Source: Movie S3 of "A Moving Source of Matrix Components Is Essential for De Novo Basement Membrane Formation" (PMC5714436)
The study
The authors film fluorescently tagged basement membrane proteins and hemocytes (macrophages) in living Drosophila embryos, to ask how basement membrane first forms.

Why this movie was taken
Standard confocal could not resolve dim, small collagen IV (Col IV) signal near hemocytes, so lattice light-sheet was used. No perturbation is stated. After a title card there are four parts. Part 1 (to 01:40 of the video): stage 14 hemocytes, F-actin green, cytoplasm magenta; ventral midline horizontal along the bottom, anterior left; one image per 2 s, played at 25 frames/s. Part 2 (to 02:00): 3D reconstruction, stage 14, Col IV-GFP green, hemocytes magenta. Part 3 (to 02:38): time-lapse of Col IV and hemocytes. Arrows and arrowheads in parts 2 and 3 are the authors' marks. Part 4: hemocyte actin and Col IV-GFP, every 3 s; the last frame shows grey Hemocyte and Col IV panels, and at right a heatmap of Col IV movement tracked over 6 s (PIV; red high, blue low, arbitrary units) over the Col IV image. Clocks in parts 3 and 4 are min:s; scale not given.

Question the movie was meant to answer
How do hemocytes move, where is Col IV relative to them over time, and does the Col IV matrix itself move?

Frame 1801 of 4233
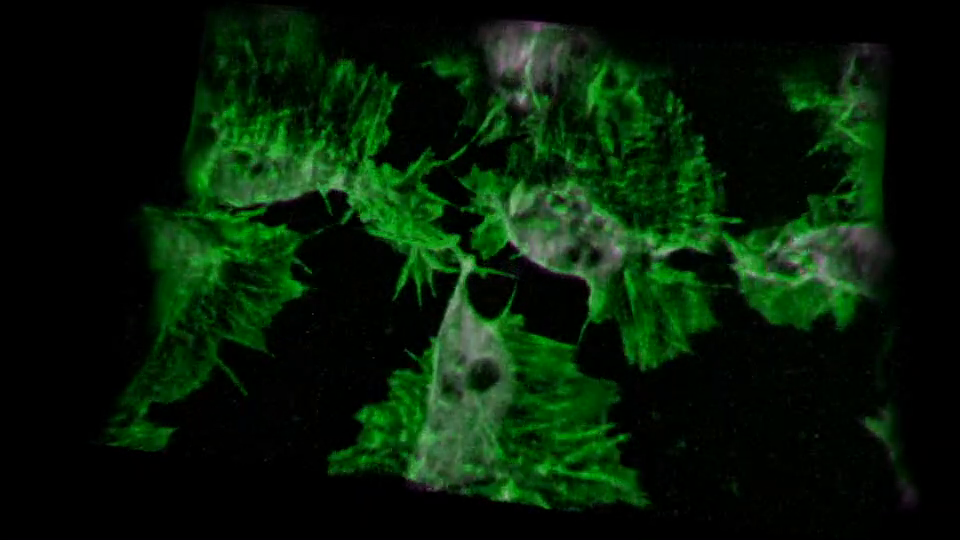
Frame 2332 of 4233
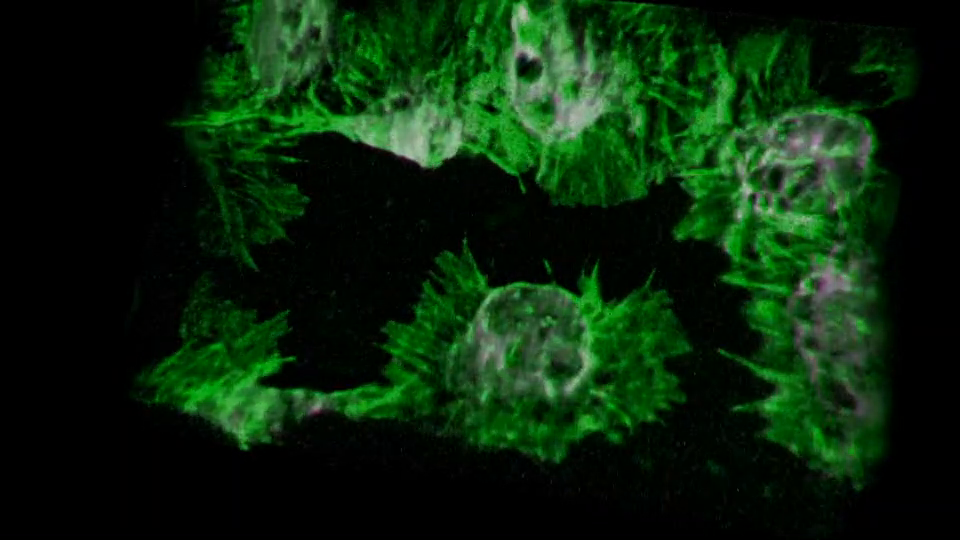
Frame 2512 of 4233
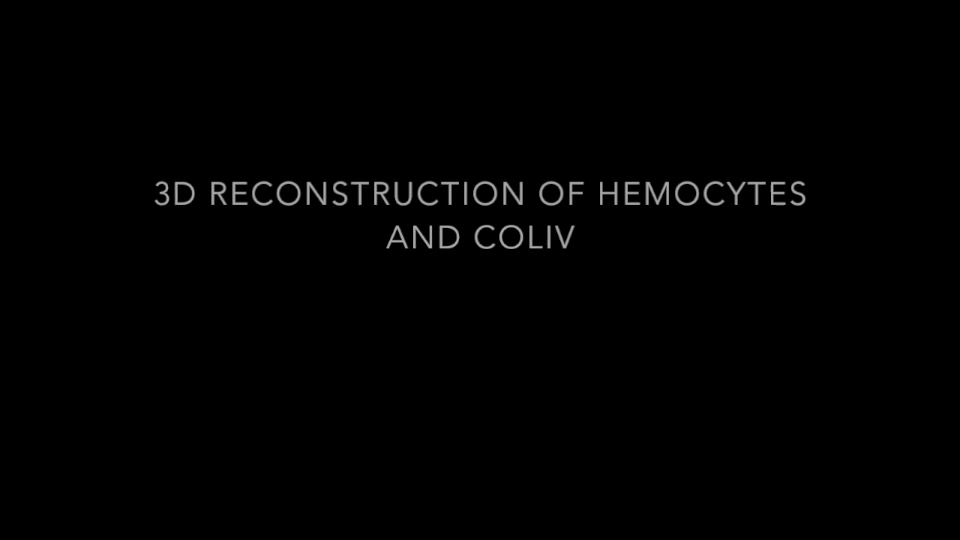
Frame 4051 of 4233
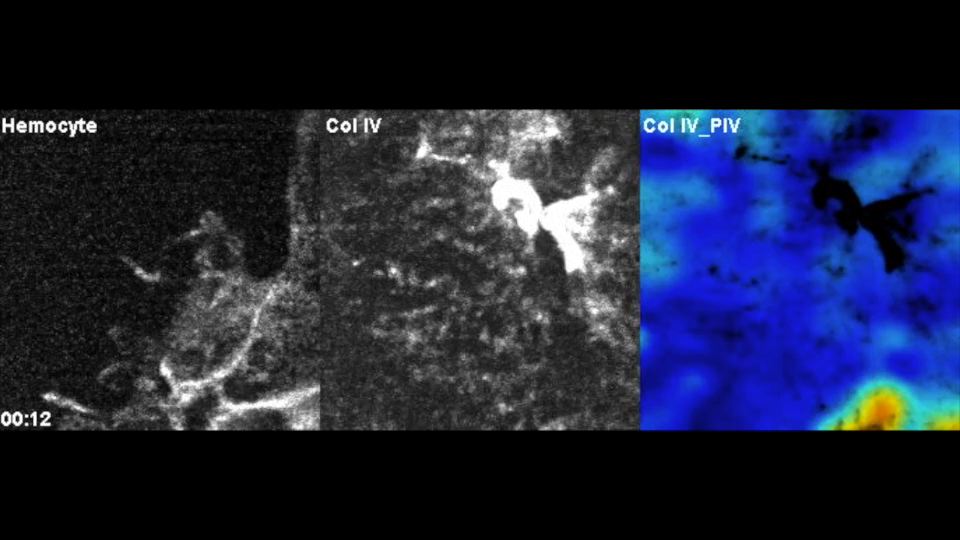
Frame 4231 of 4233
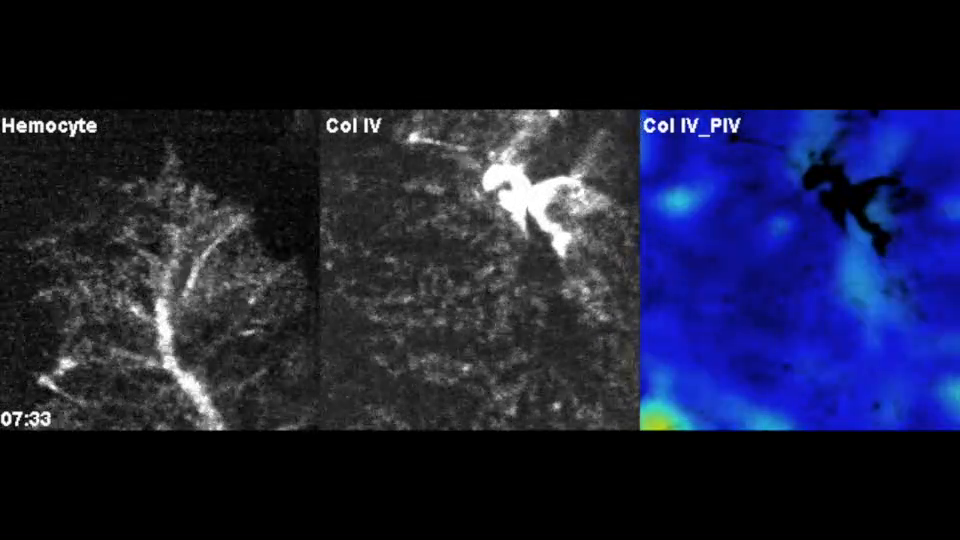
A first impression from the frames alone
Col IV is added at the edge of the matrix where hemocyte processes have been, with little thickening of matrix already formed. As recorded in note 8, small deposits appear beside process tips and one stays after its process withdraws. Col IV rises at least threefold in cell-free parts of the visited zone, but only about 1.1-fold in older matrix. A purely hemolymph-borne supply would be expected to add more evenly. The bias toward new ground suggests either secretion at process tips or processes leaving something that captures soluble Col IV (inference). The route is unresolved.

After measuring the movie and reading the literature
Collagen appears where blood cells crawl, not only edges
In one fly embryo, bare ground beside the blood cells gains collagen IV, and in one of three strips measured the gain follows how often cells touched it, but older matrix next to the cells gains about as much, so growth mainly at the matrix edge is not supported.

The tests that would settle the cause (hemocytes unable to secrete Col IV, laminin filmed alongside, bleaching under processes) cannot be run on this movie. What follows is where and when Col IV appears, in one embryo.

Stage 14 hemocytes sit on the nerve cord midline and send lamellae and thin processes onto bare lateral ground. The first reader proposed that Col IV is added at the matrix edge where processes have been, with little thickening of older matrix. The tissue drifts about 10 um during part 3, so I registered it and measured only ground with no cell above it.

The claim about old matrix fails. Matrix next to the cells gains 14.2 grey levels (52 blocks), as much as front ground at 13.6 (62 blocks). It looks small as a fold change because it starts near 29, not 6. Only far-left matrix gains little, 4.7 with an interval that includes zero.

The link to processes holds in part. In 1 of 3 lateral strips, gain follows visit count: never-visited patches do not change (n=8) and those covered in more than 20 sampled frames gain 14.7 (n=13). At matched distance rho is 0.60 and no shifted or flipped visit map exceeds 0.38; this survives 27 of 32 analysis settings. The strip nearest the cells is almost entirely visited and cannot test it. The strip near the right-hand cell goes the other way (rho -0.20), and unvisited ground there also gains. A single first visit has no general effect: excess gain is positive in about half of 126 patches. The split by distance was made after the pooled test failed, so it needs a second embryo. In the one other lattice clip, from a +Pvf2 embryo, visited ground is brighter in 9 of 12 columns but gains nothing.

Local delivery by hemocytes remains the best explanation, mostly on the authors' own evidence: Col IV does not recover after bleaching, and it stays near hemocytes kept in the head. Capture of soluble Col IV on prepared ground, and cells returning to ground already gaining Col IV, are not excluded.

The core finding is the paper's own: local puncta becoming fibrils as hemocytes move laterally, with a footprint map in Figure 3F. A later paper repeats hemocyte deposition around the nerve cord. What remains new is a modest visit count and a correction of the edge-growth reading. Interest is low.

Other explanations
(1) Ratio effect: equal absolute gain looks larger on dark ground. For: 13.6 at the front and 14.2 in adjacent matrix, baselines 6 and 29. Against: far-left gain is lower, 4.7. About 0.75 as the cause of the edge-versus-old contrast. (2) Drift or new tissue entering view. For: 181 px of drift. Against: front gain survives registration. About 0.05 for the front gain. (3) Processes prepare ground that catches soluble Col IV, for example through laminin. For: Col IV aggregates outside hemocytes without LanB1 (Figure S1G-H); another paper's abstract reports hemocytes depositing laminin in streaks. Against: no laminin channel here; no mobile Col IV pool by FRAP, tested at the midline at stage 15. About 0.2, not excluded. (4) Hemocytes pull existing matrix outward. For: the authors measure matrix deformation beneath lamellae. Against: adjacent matrix gains and does not thin. About 0.15 as a contributor. (5) Cells return to ground where Col IV is already rising (reverse causation). For: small rise before first visit, 5.8 to 7.1, and visit count is not a manipulation. Against: haze or unmasked fine processes could give the same rise. About 0.15. (6) Out-of-focus light or magenta crosstalk. Against: uncovered ground only, never-visited ground stable in x 36-39 (n=8), puncta agree. Not excluded beside the right-hand cell, where a green arc rises and fades.

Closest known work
PMC5714436 (opened; source) is the nearest: same local deposition, footprints and movie. What is left as new is only a per-patch visit count, positive in 1 of 3 strips in one embryo, and the correction that adjacent old matrix gains as much as the front. PMC10390342 (passages read, Dev Cell 2023): says hemocytes deposit Col IV around the nerve cord as they disperse, giving a transient head-to-tail gradient; differs in tissue scale and mechanics. PMC5695906 (opened, abstract and opening passages read): hemocytes deposit their own laminin in streaks; similar idea, different protein. PMC2941037 (abstract only): hemocytes at renal tubules secrete Col IV; different tissue.

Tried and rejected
Fixed-pixel comparison (left 1.40-fold, adjacent 1.25, front 3.72) rejected because of 181 px drift; it also does not give the reported 1.1-fold for old matrix. A first registered stack failed on a negative offset. Pooling all strips for the first-visit test gives almost no effect (paired median -0.08, 0.56 and 0.26 at thresholds 45, 55 and 70); splitting by distance was done after seeing this, so the positive strip is a post hoc finding. Strips x 33-35, x 40-42 and the left region did not support the visit relation. The background-subtraction column for the puncta metric is meaningless and was ignored. Rates were abandoned because of the clock discrepancy. Not run: bleach, secretion block, laminin channel (need new experiments).

